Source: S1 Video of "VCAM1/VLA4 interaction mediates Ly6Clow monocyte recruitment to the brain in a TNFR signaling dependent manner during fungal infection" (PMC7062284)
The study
The authors open a small window in the skull of living, anaesthetised mice and use intravital microscopy to film leukocytes in the surface vessels of the brain, in naive mice and in mice infected intravenously with C. neoformans. They ask which monocytes are present and which molecules control their recruitment.

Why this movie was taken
It is part of the baseline description, in a naive (uninfected) CX3CR1 gfp/+ mouse. GFP (green) is expressed from the CX3CR1 gene, predominantly in monocytes; the caption calls the GFP+ cell a monocyte. The green channel also picks up tissue autofluorescence. The field contains a brain postcapillary venule; no separate vessel dye is mentioned. Single panel, 40x water-immersion lens. The printed clock runs from 0 to 4 min 52.9 s over 145 frames, about 2 s apart (the methods state 1 frame per second). Scale bar 10 µm.

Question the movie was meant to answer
How does a GFP+ cell in a brain postcapillary venule behave over several minutes when there is no infection?

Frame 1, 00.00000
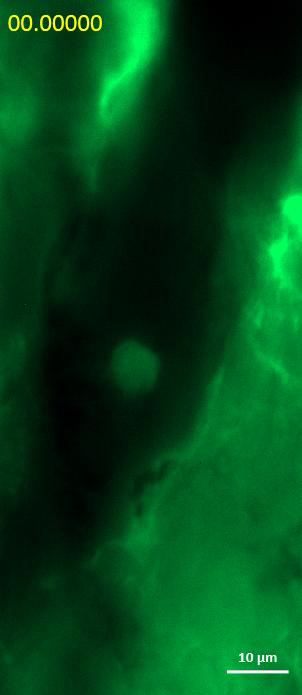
The vessel is a postcapillary venule on the brain surface, the segment where leukocytes usually contact endothelium. Its lumen, about 30 µm across here, appears as a dark corridor because blood carries no label and red cells absorb light; the flanking tissue glows through autofluorescence and, probably, out-of-focus GFP. The brightest irregular bodies along the wall could be perivascular or meningeal macrophages, many of which also express CX3CR1 (PMC9712536), though one frame cannot separate them from autofluorescent matrix.

Within the lumen sits a single GFP+ monocyte, nearly round and roughly 8 µm wide, with no visible leading edge or trailing tail. Its crisp outline means it is barely moving during the exposure, since a cell carried in free venular flow would smear into a streak. It is therefore probably held on the endothelium above or below the focal plane, even though it projects away from the side walls.

In other vessels, monocytes tether and roll through selectins, arrest or crawl through integrins, and patrol resting endothelium with or against the flow (PMC5742122). Without infection, the endothelium should present few inflammatory adhesion molecules. The film asks which behaviour this cell shows: rolling, firm arrest, crawling or release. Its compact shape does not decide between these, because a monocyte filmed in another naive venule of this study is just as compact while it crawls against the blood flow. Only its motion will tell.

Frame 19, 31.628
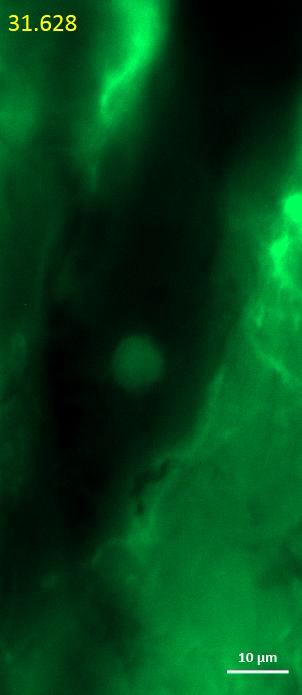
The monocyte stays essentially arrested for these 31 seconds. Its centre shifts by slightly under 1 µm, in small steps in one direction, mostly along the vessel, while the wall landmarks hold nearly the same position. That is about 1–2 µm/min. Selectin-mediated rolling in other venules usually covers micrometres per second, so rolling no longer fits this interval.

The cell is probably held by integrin bonds, such as LFA-1 or VLA-4 binding endothelial ICAM-1 or VCAM-1, which resting endothelium can carry at low levels. The movie does not show which molecules act. Its outline goes from slightly angular to rounder, with no protrusion or tail, so it shows no clear polarisation for crawling. The small displacement could be the start of slow crawling, a yielding of the adhesion under shear, or slight tissue or focus movement.

Blood flow is not visible here, so a locally stagnant vessel could also leave a cell in place without strong adhesion.

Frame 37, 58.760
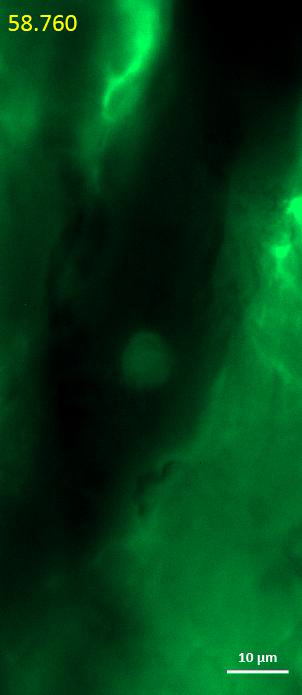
The monocyte stays held but has begun to shift, by about 1.1 µm relative to the wall in 27 s (2.5 µm/min), about twice its earlier pace. It moves obliquely, somewhat more across the vessel, toward the wall lined by the brightest bodies, than along it. The progress is spread over the whole interval in small increments, with no lasting pause. The tissue itself slides sideways by about 0.3 µm the same way, so local drift explains a minority of the apparent shift, and the offset remains when focus returns near 55 s.

Simple yielding of adhesion to axial flow would not readily produce the part directed across the vessel, so this modestly favours slow crawling, or rocking over an adhesion site as integrin bonds on one side release and others form. Uneven local flow pushing a loosely tethered cell would also fit. Patrolling monocytes in healthy venules elsewhere travel faster, about 9–17 µm/min (PMC5742122). The outline of this compact cell becomes slightly irregular but shows no clear leading edge, and focus varies too much to call that polarisation.

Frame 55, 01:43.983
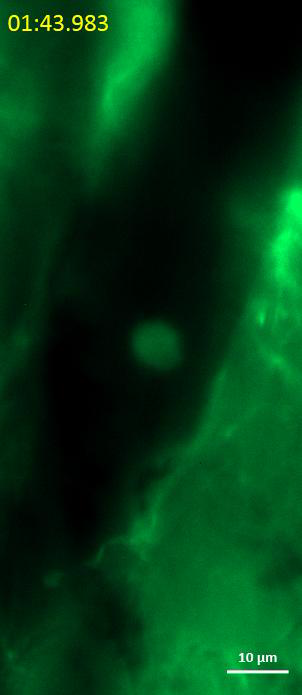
The monocyte is still held in the venule but is creeping. Over 45 s it moves about 2.6 µm relative to the wall, roughly 3.5 µm/min, obliquely along the vessel and toward the wall with the brightest bodies. About a third of this falls between 1:02 and 1:20, when few frames were recorded, and the cell never goes back. Wall landmarks shift by only about 0.4 µm, so neither tissue movement nor refocusing explains most of it.

The persistent direction, continuing the earlier oblique shift, strengthens slow crawling over rocking in place. From about 1:20 to 1:34 the cell carries a blunt corner on its wall-facing side, which softens into a rounded shoulder by 1:44. It lasts through small focus changes, so it is probably a real protrusion or an attachment point under tension. It points sideways and slightly rearward of the cell's motion, however, so it does not behave as a leading edge.

Probably a few integrin bonds turn over as the cell's actin cortex pushes forward. Passive drift on loose tethers remains possible because flow direction is unknown. The cell looks brighter probably because it is better focused, not because CX3CR1 expression rose; the surrounding tissue meanwhile dims slightly.

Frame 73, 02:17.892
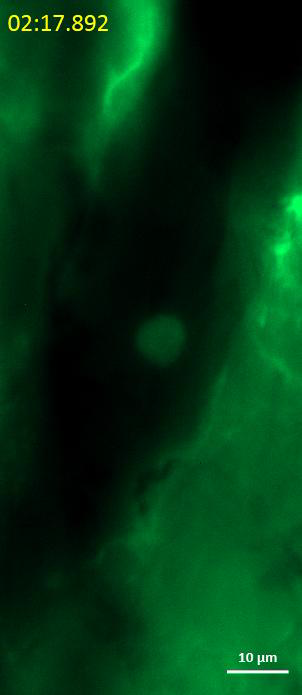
The monocyte stays held and keeps creeping in the same oblique direction, only a little more slowly: about 1.5 µm relative to the wall in 34 s, 2.6–2.8 µm/min. The part directed across the vessel is clearly its own, because wall landmarks hold their sideways position. A larger axial step between about 1:56 and 2:07 is about half shared by the wall, which then slides back, so the cell's real pace is steadier than it looks.

The cell remains compact, with at most slight angularity, no lasting front or tail, and a gap of about 8 µm to the side wall. It has travelled less than its own diameter since the start. This fits firm adhesion with slow turnover of integrin bonds, probably on endothelium above or below the lumen, better than typical patrolling, in which monocytes of other healthy venules move several times faster. Passive creep on loose tethers is still possible. The cell now dims as the focal plane shifts, and the whole field is slowly fading too, so neither its dimming nor its earlier brightening need mean a change in reporter expression.

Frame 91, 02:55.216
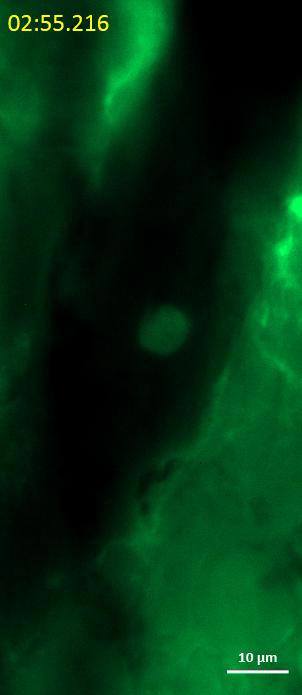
The monocyte keeps creeping, still held in the venule. It moves about 1.4 µm in 37 s (2–2.5 µm/min), now almost purely along the vessel with little component across it. Measured against the wall, the pace is even: an apparent halt between 2:43 and 2:50 arises because the tissue slides back while the cell goes on. Wall landmarks end close to where they began, so the axial movement is the cell's own. Its summed path is now roughly one cell diameter.

From about 2:27 the cell gradually becomes slightly oval, and by 2:43–2:55 it measures about 8.4 by 6.8 µm and is still oval at the end. The change builds over half a minute and persists across focus shifts, so it is probably a real, weak deformation. Its long axis lies obliquely across the vessel, roughly 45° from the present direction of travel, so it does not show a cell polarised along its path. It could reflect mild actin-driven reshaping with integrin bonds turning over, or a tethered cell pulled between uneven attachments. The shift toward axial motion makes passive creep under flow harder to exclude, since flow direction is unseen. The cell shows no lasting front or tail, detachment or passage through the wall.

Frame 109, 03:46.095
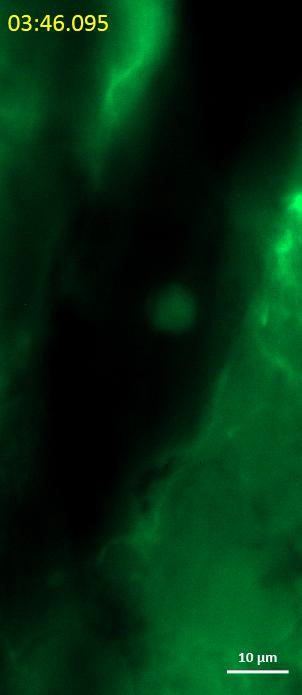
The monocyte is still held in the venule and keeps creeping in its established direction, somewhat faster: about 3.4 µm in 51 s relative to the wall, or 4 µm/min, against 2–2.5 before. The wall itself ends only about 0.4 µm from where it was. The cell advances almost continuously, quickest near 3:00–3:04 at about 5 µm/min, then about 3 µm/min until 3:29 and about 4 µm/min thereafter, with no real halt.

Its path, axial at first, turns obliquely toward the wall with the brightest bodies again from about 3:24, and its total is about one and a third cell diameters. Persistence without reversal argues against rocking on one fixed adhesion site; the contact has probably been renewed as integrin bonds break and re-form. The oval shape persists to about 3:00 and then gives way to a rounder one without a lasting front or tail, so sustained polarisation is not seen. Slow crawling and flow-driven creep on short-lived bonds both remain plausible, as flow direction is unseen.

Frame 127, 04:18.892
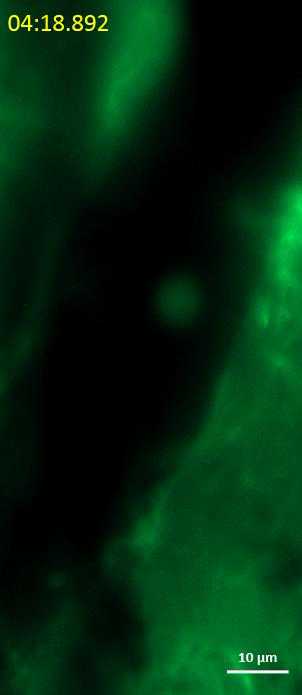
The monocyte remains held in the venule and keeps creeping the same way, now almost along the vessel axis, by about 1.9 µm in 33 s relative to the wall (about 3.5 µm/min, close to its previous pace). It advances at about 4 µm/min until 4:08 and then slows to under 2 µm/min through 4:18. This slowing is the clearest change of pace so far.

Such a slowing would fit an adhesive contact renewed at an uneven rate as integrin bonds break and re-form, although the movie identifies neither the bonds nor the driving force. Active crawling and passive creep under flow remain possible.

Whenever the focal plane shifts between 4:07 and 4:17, the cell looks narrower and straight-sided, about 6.2 by 7.5 µm, and it looks round in the frames between and at 4:18. The blurred round views do not prove that it is round. A faint strip of signal beside its straight edge, however, suggests that overlying tissue may partly shade the cell, so the narrowing is not by itself evidence of polarisation.

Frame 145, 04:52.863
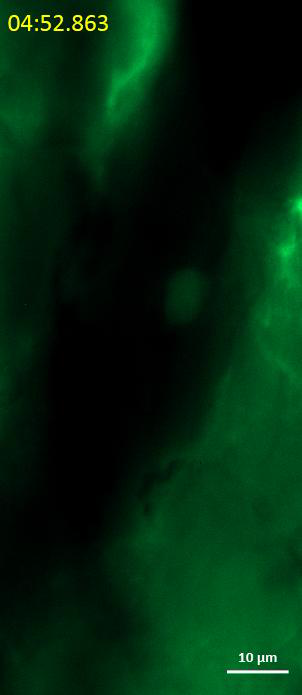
The monocyte ends the film still held in the venule and creeping, by about 1.5 µm in 34 s relative to the wall (2–3 µm/min). It barely moves until about 4:27, then advances in small increments, obliquely along the vessel and toward the wall with the brightest bodies. Wall landmarks shift by less than 0.2 µm, so the movement is the cell's own.

From 4:28 onward the cell is oval, about 6 by 8 µm, and it becomes steadily more so. Its long axis ends nearly parallel to the vessel, closer to the vessel axis than to the cell's own oblique path. The change began with a focus shift, so the film may show a different level of the same cell. Yet the oval lasts through a partial focus return near 4:46, and the cell was wider early in the film when the wall was in similar focus, so mild, real elongation is plausible. Crawling or stretching by flow could both produce it. The cell's final dimness mostly follows the fading of the whole field.

Over nearly five minutes the cell covers about 14 µm almost in a straight line, without release, reversal or passage through the wall. In this uninfected venule it behaves as an adherent, very slowly crawling cell, probably through integrin turnover, although flow-driven creep remains unexcluded.

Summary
A GFP+ monocyte in a postcapillary venule on the brain surface stays within the lumen's outline throughout the film, probably attached to endothelium above or below the focal plane. At 0 s it is nearly round and about 8 µm across. It hardly moves for the first 31 s (about 1 µm/min), then creeps obliquely along the vessel and toward the wall with the brightest bodies. Progress is nearly continuous at about 2–4 µm/min, fastest between about 3:00 and 4:08 and briefly slower from 4:09 to 4:27; it is most nearly axial from about 2:15 to 3:15. By 4:52 it has moved 13.7 µm relative to the wall, which itself drifts about 1.3 µm sideways. It stays compact, with a sideways blunt corner (1:20–1:34), a slight oval form (about 2:30–3:00) and, from 4:28, a clearer oval, perhaps partly through focus. It does not detach, reverse or cross the wall. Sustained contact in a perfused venule would require adhesion, probably integrin bonds that break and re-form: in healthy tissues studied elsewhere, blocking LFA-1 detaches patrolling monocytes (PMC5742122). The movie identifies neither these molecules nor the flow, so active crawling and passive creep both remain possible.

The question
Largely answered for this cell. Without infection, it remains in the venule for nearly five minutes and advances slowly, at about 3 µm/min on average and almost in a straight line. The frames at 0 s, 58.8 s, 2:17, 3:46 and 4:52 show this steady displacement against nearly fixed wall landmarks. Rolling as seen in other venules, at micrometres per second, and rapid release are excluded for this cell, and no extravasation is seen. Slow crawling is the best description. Without visible flow or a lasting leading edge, active migration is not proven here, but the study's other naive film supports it: a similarly compact monocyte moves slowly across the venule and slightly against the marked blood flow, which passive pushing would not explain. One cell in one vessel cannot show how typical this is, and GFP alone does not establish its monocyte subset. In a naive spinal cord, crawling CX3CR1-GFP+ cells were few and moved only locally (PMC5332504, one mouse).

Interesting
1. The monocyte travels nearly two diameters while mostly round and at about a third or less of the 9–17 µm/min reported for patrolling monocytes in healthy venules elsewhere (PMC5742122). Its brief shape changes do not point along its path. It may be weakly polarised, or pushed by flow. The displacement is certain, its cause uncertain. Labelled plasma or beads would give flow direction; faster z-stacks would reveal the contact and true shape. Blocking antibodies would test adhesion: in this study's infected mice, anti-VLA4 injection is followed by loss of monocytes from the vessel walls, but whether VLA-4 holds this resting cell is unknown.

2. The cell keeps one general direction and narrows its gap to the wall with the brightest bodies from about 10 to 6 µm. It could be following the endothelial curve or a local cue, or this could be chance. The approach is fairly sure, guidance very speculative. Tracking many cells against flow and wall position would test it.

3. Bright, irregular, process-like bodies stay beside the lumen throughout. They may be resident CX3CR1+ macrophages in contact with the vessel, but autofluorescence is also possible; I am moderately unsure. CD206 labelling and a GFP-negative control mouse would distinguish these, bearing in mind that some perivascular macrophages lack CX3CR1 (PMC9712536).

